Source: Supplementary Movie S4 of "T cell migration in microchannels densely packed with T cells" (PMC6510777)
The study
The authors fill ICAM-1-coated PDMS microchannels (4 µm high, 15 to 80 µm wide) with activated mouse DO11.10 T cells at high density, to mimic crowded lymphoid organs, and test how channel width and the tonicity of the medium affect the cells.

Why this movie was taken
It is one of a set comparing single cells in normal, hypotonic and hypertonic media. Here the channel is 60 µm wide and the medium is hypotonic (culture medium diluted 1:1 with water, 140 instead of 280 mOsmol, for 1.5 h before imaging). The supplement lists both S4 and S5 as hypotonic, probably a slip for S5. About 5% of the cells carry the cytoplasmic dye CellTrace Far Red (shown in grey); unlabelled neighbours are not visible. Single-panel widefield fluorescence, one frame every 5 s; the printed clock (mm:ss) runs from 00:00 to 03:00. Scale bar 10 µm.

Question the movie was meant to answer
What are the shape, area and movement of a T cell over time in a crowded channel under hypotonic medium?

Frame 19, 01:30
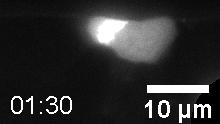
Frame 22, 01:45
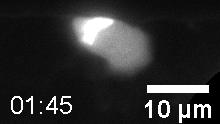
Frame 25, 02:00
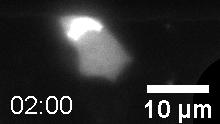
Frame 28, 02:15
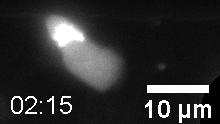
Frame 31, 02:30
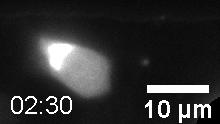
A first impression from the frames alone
The T cell is carried backward about as fast as it crawls, keeps its polarity, and its rear returns almost to its starting point. Seen: from 01:20 to about 02:30 front and rear both move rear-first by roughly 12 µm in 70 s, close to the pace of the earlier crawl (about 10 µm in 75 s). The CellTrace-rich end stays behind the broad body and the cell later crawls off with the same polarity. By 02:20 the rear tip is back nearly level with its 00:00 position along the wall. Established knowledge: a T cell that reverses actively normally rebuilds its front and uropod. Inference: the crowd overrides propulsion without resetting polarity. The near-complete return suggests an elastic recoil, in which the crawling cell compresses the jammed cells ahead and is then pushed back. A collective flow reversal, or loss of LFA-1 grip with slipping actin flow, would also fit.

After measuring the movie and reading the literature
One crowded T cell slides backward, tail first
In one movie of a channel packed with T cells, one labelled cell crawled about 10 µm forward and then slid about 12 µm backward, tail first and without turning round, while two small specks ahead of it also moved back, which suggests but does not prove that its surroundings carried it.

This is one event in one cell, and the test that would settle its cause, tracking the neighbouring cells, cannot be run because they are unlabelled and the dark background is too faint.

What is seen is clear. A crawling T cell has a broad front and a narrow tail, here marked by a bright core. For 75 s this cell advances 10.1 µm along the wall. For the next 70 s the whole cell moves 12.4 µm tail first, at 10.7 µm/min with a peak of 22.6. Its axis swings to about 59° and returns, but never flips, and the cell starts forward again. Its asymmetry does weaken late, so polarity is kept in direction, not fully in strength. The wall stays still, so the stage did not move.

What carried it is inferred. Both trackable particles ahead of the cell also retreat, by about 6 and 4 µm, and later move forward. Their 15 s displacements correlate with the cell's at 0.76 and 0.93. Against this, the wall particle matches better at another lag, shifted tracks do as well in 17% of cases, that particle turns forward before the cell does, and no particle is tracked as the slide begins. A local counter-motion of the crowd remains the best reading, about 60%, but pressure-driven flow would look similar, although the authors saw no bulk convection.

The recoil idea is weakly supported. The clip starts with the cell already moving fast, so returning to frame 1 means little; the centroid overshoots it and the retreat comes in bursts. Long-range compression is not excluded.

None of five other movies shows a slide of this size. In S3 and S5 any retreat is about 1 µm. In S2 and S7 a polarity-signed speed gave 7 weak hits in 39 segments; most are measuring errors, one S7 cell drifts 1-2 µm. Nothing can be said about frequency or about hypotonic medium.

The paper does not describe the event. Fig. 5A includes part of the retreat without comment, and the plotted averages hide direction relative to polarity. The supplementary figures were not in the file. The idea that crowding shoves T cells is already in print for lymph nodes, so this is a visible case of a known kind. Labelling all cells, and scoring velocity against polarity in the authors' full recordings, would settle it.

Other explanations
Elastic recoil of a compressed jam: about 15%. For: slowing in frames 9-15, material ahead moves back. Against: overshoot of the clip start, peak speed 10-15 s after onset with a second burst at frames 22-23, particles travelling about as far as the cell. The advance-return relation needs many cells: not testable.
Pressure-driven flow: about 12%. For: would move cell and particles together; the paper says such gradients can arise. Against: the authors report no bulk convection.
Active rear-first crawling, or loss of LFA-1 grip as prime cause: about 11%. For: particle and cell timing is imperfect. Against: no polarity flip. No actin or integrin marker, so untested.
Stage drift or recropping: under 2%.

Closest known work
Nearest: PMC4865483 (passages opened). Same: surrounding cells 'push and shove' T cells in lymph nodes; non-voluntary movement could be a quarter of measured motility. Differs: inferred from residual vibrating motion when voluntary movement is blocked, not a polarised cell moved 12 µm tail first. What is left as new is only the visible single event.
PMC6510777 (source, opened): same cell in Fig. 5A and movie; event not described.
PMC6527389 (passages opened): T cells crawl upstream on ICAM-1 and downstream on VCAM-1 under imposed flow; no crowd.
Abstract only: PMC8460252 (progenitors dragged by an epithelial layer).

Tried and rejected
Stage drift: rejected. Background texture correlation in S4: dominated by static wall, text and mask edges, not used. Automatic streak slopes: NaN and edge values, not used. Black corner patch: a masked region with a jumping edge, not used. Automatic rear-first score in S2 and S7: finds the S4 slide (-11.3 µm/min) but its few hits elsewhere are mostly errors, so it gives no reliable frequency. S5 neighbour texture correlations are low in several strips and not relied on.

